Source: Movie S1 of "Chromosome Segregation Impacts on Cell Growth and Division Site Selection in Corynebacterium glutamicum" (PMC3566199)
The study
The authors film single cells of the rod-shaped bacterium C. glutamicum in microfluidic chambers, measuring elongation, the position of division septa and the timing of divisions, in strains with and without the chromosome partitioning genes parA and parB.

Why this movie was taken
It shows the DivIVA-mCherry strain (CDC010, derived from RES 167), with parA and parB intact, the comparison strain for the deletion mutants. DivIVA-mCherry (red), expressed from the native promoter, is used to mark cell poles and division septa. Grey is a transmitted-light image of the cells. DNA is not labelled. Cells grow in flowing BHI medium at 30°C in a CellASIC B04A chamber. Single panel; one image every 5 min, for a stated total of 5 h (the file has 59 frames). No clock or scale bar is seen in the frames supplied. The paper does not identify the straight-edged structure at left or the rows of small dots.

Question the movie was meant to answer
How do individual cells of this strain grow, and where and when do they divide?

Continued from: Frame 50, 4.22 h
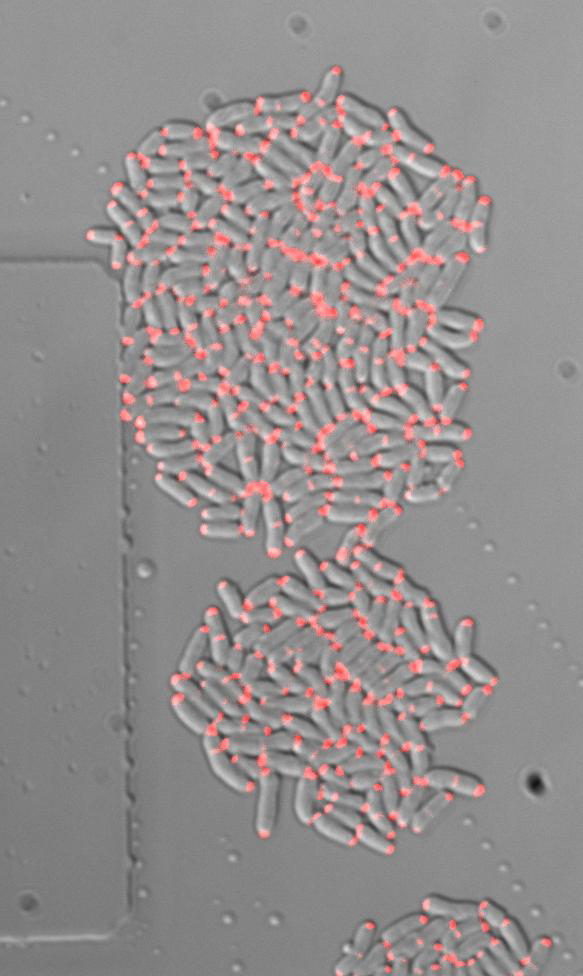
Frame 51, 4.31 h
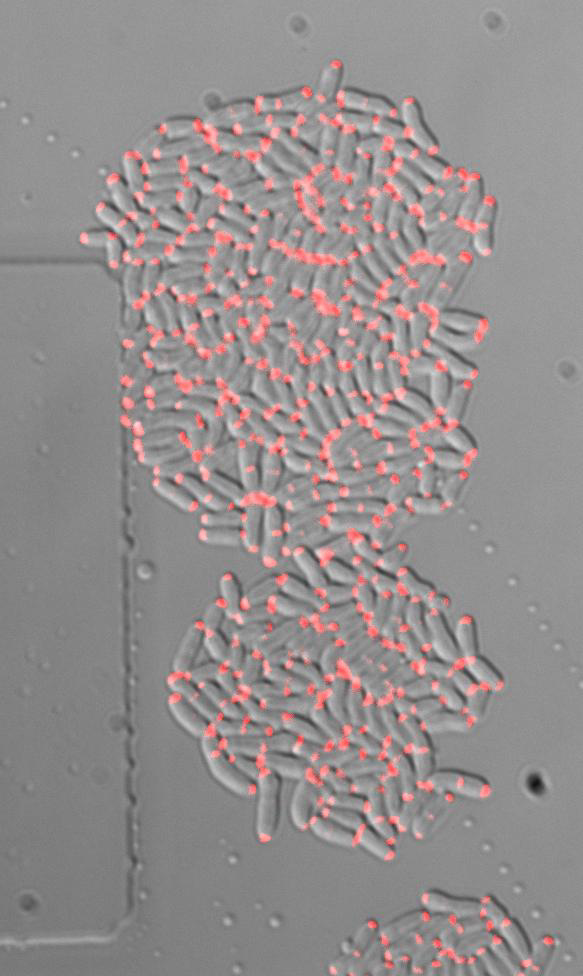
The two colonies now press into each other. The short rods that bridged them have been turned and packed against the lower cluster's upper edge, and the gap around them has narrowed. Elongation and division behind both fronts probably supply the push.

Division continues beside this contact. On the lower cluster's upper-left flank, a rod with a mid-length DivIVA-mCherry band at 4.22 h is now bent at that site into two sisters of roughly similar length, so the break again fell within one 5-minute interval. At the upper cluster's bottom knot of poles, one of the paired upright rods already had a band, and its neighbour now gains a faint one at nearly the same level, as expected of close relatives with similar cycle timing. The downward rod's band persists without a bend.

On the lower-left flank of the upper cluster, formerly parallel rods curve into a whorl around internal DivIVA foci. Sisters there may be folding at new septa under compression, though I cannot trace each cell. The lower cluster's lower-right projecting rod keeps its band, still straight.

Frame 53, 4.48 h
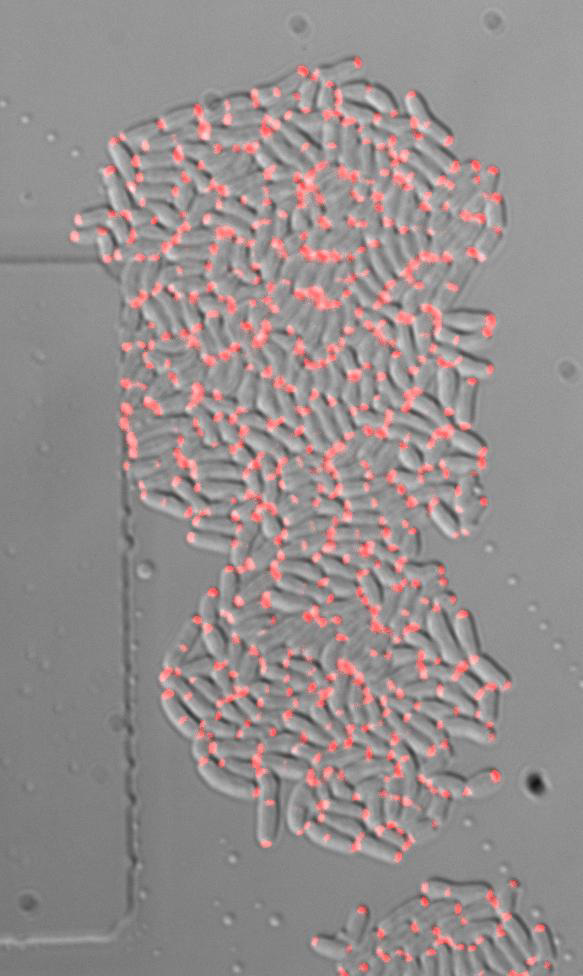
The marked septa beside the colony contact now complete, and the two fronts merge into one mass. At the bottom knot of poles, the downward rod, still straight at 4.31 h, breaks at its DivIVA-mCherry band by 4.40 h, leaving a short upper sister by the knot while the lower one slants aside. The paired upright rods above carry clear bands at matching levels at 4.40 h, and shorter, displaced cells replace them by 4.48 h. These probable relatives therefore seem to go from band to separation almost together.

The lower cluster's lower-right projecting rod, faintly banded at 4.22 h, hinges by 4.48 h, roughly 15 minutes later, and its outer daughter swings upward. The nearby downward-pointing rod was unmarked at 4.31 h and gains its own band by 4.40 h, yet stays straight.

The left-flank whorl relaxes into straighter, nearly parallel cells with DivIVA foci at their ends. At least part of its curvature was therefore probably temporary bending or packing under compression.

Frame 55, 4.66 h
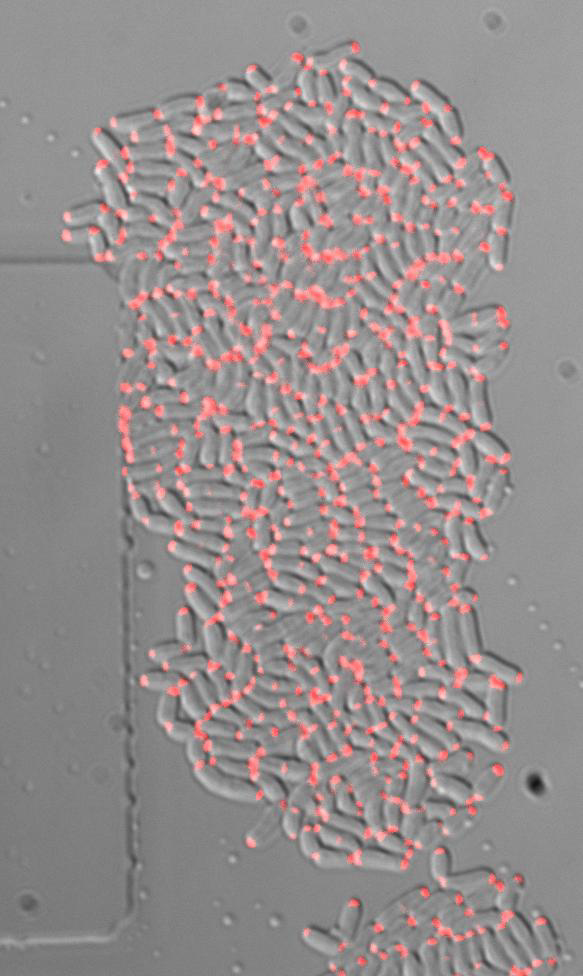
The two colonies are knitting into one sheet, as growth and division on both sides push cells into the waist: its right notch is almost gone by 4.66 h and its left one is shallower. At the waist's right flank, a pair of parallel upright rods lengthens without internal DivIVA-mCherry bands, so elongation again comes before visible septation.

Separation continues at the free edges. In the third group, the top rod snaps by 4.57 h into a short upright sister and a longer one lying along the edge, another apparently unequal pair. The lower cluster's downward rod, banded since 4.40 h, is displaced at its band by 4.57 h; its outer part slants away and looks shorter than the whole rod did, so a completed septum is likely, about 10 minutes after the band appeared. A left-flank rod swings outward by 4.66 h, perhaps pushed by growth behind it.

Parallel rods near the left margin gain faint internal specks, perhaps the start of another locally matched round of septation.

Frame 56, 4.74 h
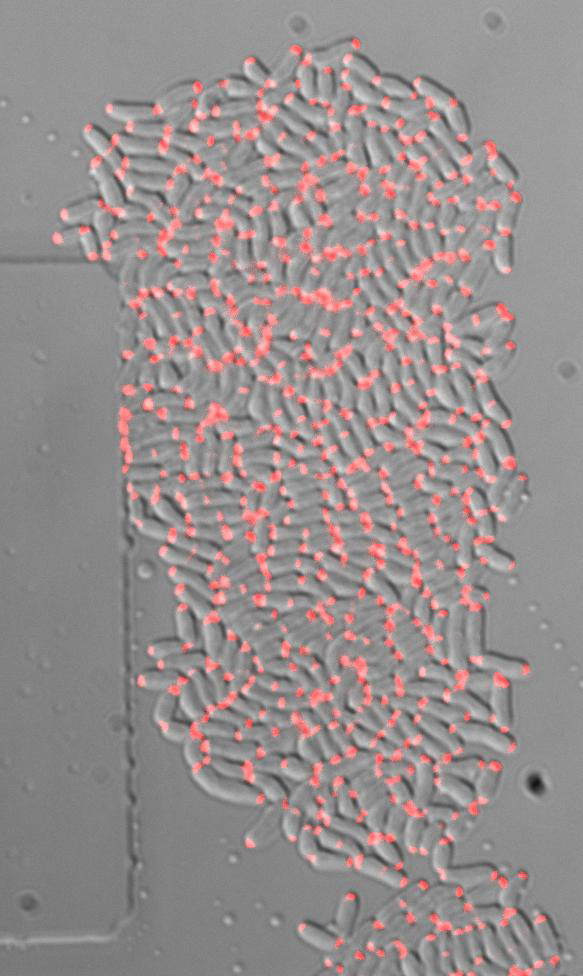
Most of the change over these 5 minutes is packing and reorientation, with early septation starting among parallel neighbours. In the left interior, side-by-side rods that were nearly unmarked at 4.66 h now carry faint DivIVA-mCherry specks at similar levels. In the central ranks, a few internal specks strengthen, so the locally matched round suggested earlier seems to be reaching further in. Nearby poles line up in rows, as expected when confined sisters stay end to end beside their relatives.

At the waist's right edge, one of two downward-pointing rods now slants outward, probably pushed by growth behind it. The pair of upright rods below is still unbanded. At the lower cluster's bottom edge, two cells lying end to end bend apart at the bright DivIVA junction between them, and the outer one tilts until it almost touches the third group. They have been separate rods with abutting poles since about 4.22 h, so this is an old contact giving way, probably under crowding, and not a new division. These two populations are now starting to meet.

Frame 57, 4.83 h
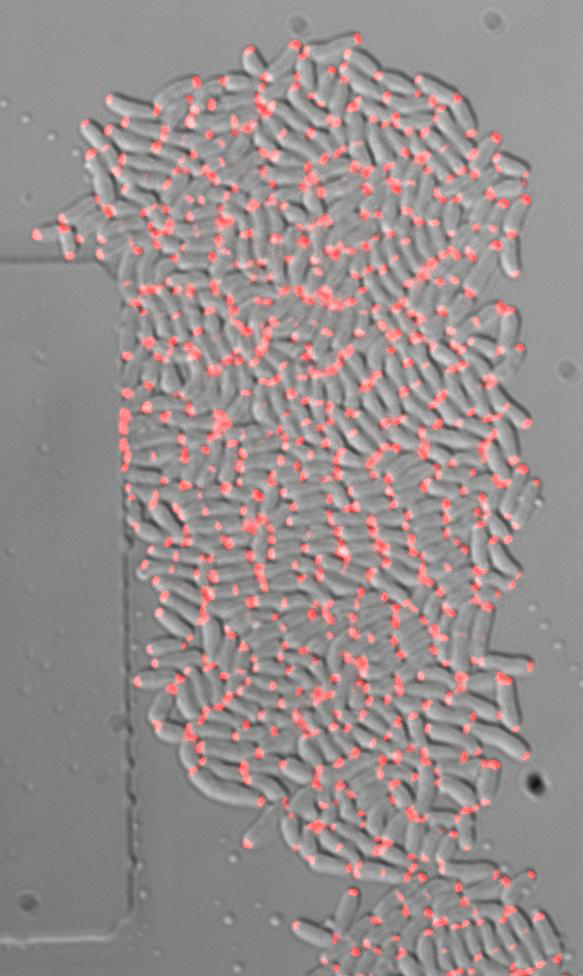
The merged colony is still elongating and starting new septa as the movie ends. The pair of upright rods at the waist's right flank, which had lengthened without a band since at least 4.66 h, now both show faint internal DivIVA-mCherry specks at nearly the same level. Visible septation thus again follows elongation, probably in close relatives. The central ranks mostly keep their rows of foci, so little obvious separation occurs there over these 5 minutes.

Growth inside also pushes cells out at free edges: the hinged cells beside the corner of the straight-edged structure move outward, a top-right rod swings upright, and left-flank rods advance into the shrinking notch. The lower cluster now meets the third group.

Taken together, these cells divide roughly but not exactly at mid-length, often 10–30 minutes after a band appears, with related neighbours commonly in step. DivIVA fits a marker of new poles, but this movie alone cannot show where wall is inserted or how the chromosomes guide septum placement.

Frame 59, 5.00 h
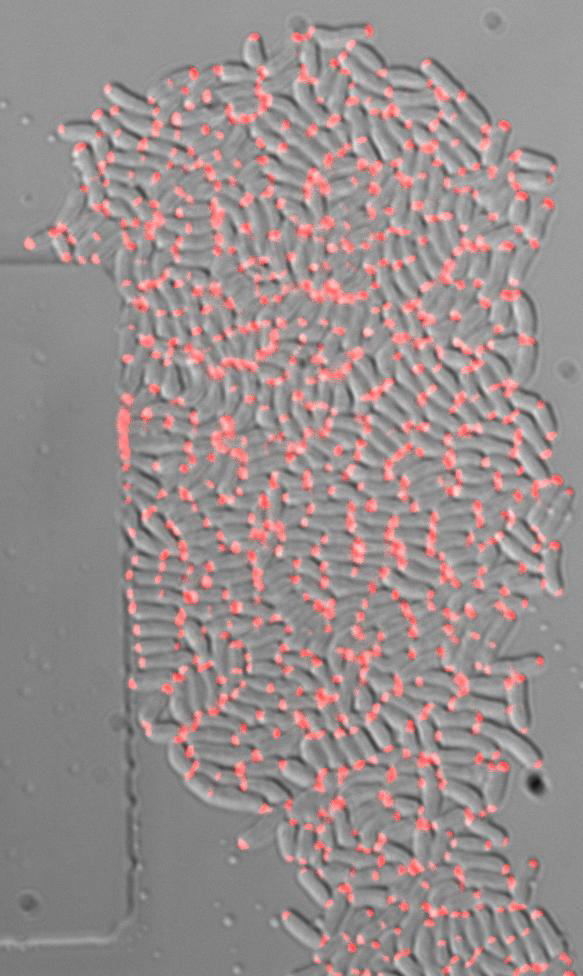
The colony now fills the space beside the straight-edged structure and starts to be shaped by it. Left-flank rods that splayed into a shallow notch at 4.83 h are pressed up to the edge by 5.00 h. There they form a stack of parallel cells lying across it, their DivIVA-mCherry-capped poles in a row. Growth behind them probably pushes the poles against the edge until it lines them up, consistent with its acting as a barrier.

On the open right flank the front moves outward by up to about a rod's length: one rod swings to point downward, and another hinged pair straightens into an arc. The waist pair with faint specks tilts outward without a clear break. At the bottom, the lower cluster and third group now interlock.

The central ranks shift outward with their rows of foci largely intact. Since such rows can mark poles or septa, divisions there cannot be counted reliably; the timings come mainly from margin cells.

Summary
*Corynebacterium glutamicum* lengthens, builds a septum across the rod, then splits into sisters whose new poles come from that septum. In other work, DivIVA recruits wall synthesis to poles; here DivIVA-mCherry marks poles and division sites. Clusters began as about ten and four or five rods at 0 h. The area each covered grew more than sixfold between 0.69 and 3.79 h, doubling about every 69 minutes in both. Elongating rods gained faint internal foci that became bands. Sisters then pivoted apart within a frame or two, often staying hinged, probably because the outer wall broke suddenly after the septum was complete; faster imaging in other work puts the break at about 10 ms (PMC4999543). Division was asynchronous overall, but neighbouring rods often septated together, as from about 1.64 to 1.98 h and at 3.45–3.79 h. Crowding later turned cells and hid pivots. The two colonies met at 4.22–4.48 h, and the lower one met a third group by 4.83 h. By 5.00 h, rods were stacked against the straight edge.

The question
The movie answers this partly. Individual rods elongate before visible septation (bottom rod of the upper cluster, 1.38–2.24 h; upper-left rod, 2.59–3.28 h). They divide approximately at mid-length, but placement varies: the lower cluster's bottom rod had an off-centre band at 2.59 h and gave clearly unequal sisters by 2.93 h, and another rod there seemed to carry two marked sites at once (1.64–1.98 h), breaking first at the later, more central one. Separation usually follows a visible band by 10–30 minutes (0.95–1.12 h; 2.16–2.76 h). These estimates come mostly from margin cells at 5-minute intervals. Exact elongation rates, septum positions and interdivision times need tracked outlines. Without wall or DNA labels, the movie cannot show where wall is inserted or how chromosomes affect placement; the Par mutants are not shown.

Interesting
Neighbouring rods often gain foci together (1.64–1.98, 3.36 and 4.83 h). They may be close relatives that inherited similar size or cycle stage. The pattern is fairly clear, kinship is not. Lineage tracking could compare sisters with equally close non-relatives.

The delay from band to separation varies, and pivots are inconspicuous inside packed colonies (3.62–3.79 h). Confinement may resist the final wall break or merely hide it, as in *Mycobacterium smegmatis*, where confined sisters more often separate straight (PMC4999543); septum completion may also vary. I am confident of the variation, unsure of the cause. A membrane dye and a wall label, in loose and tight chambers, would separate septum closure from wall breakage.

By 5.00 h, rods lie parallel to each other and across the straight edge, with poles against it. Snapping division may fold sisters side by side into such stacks, and growth pressure may then align them. The stack is clear, the mechanism a guess. Simulations with and without snapping, plus chambers of different wall geometry, could test it.

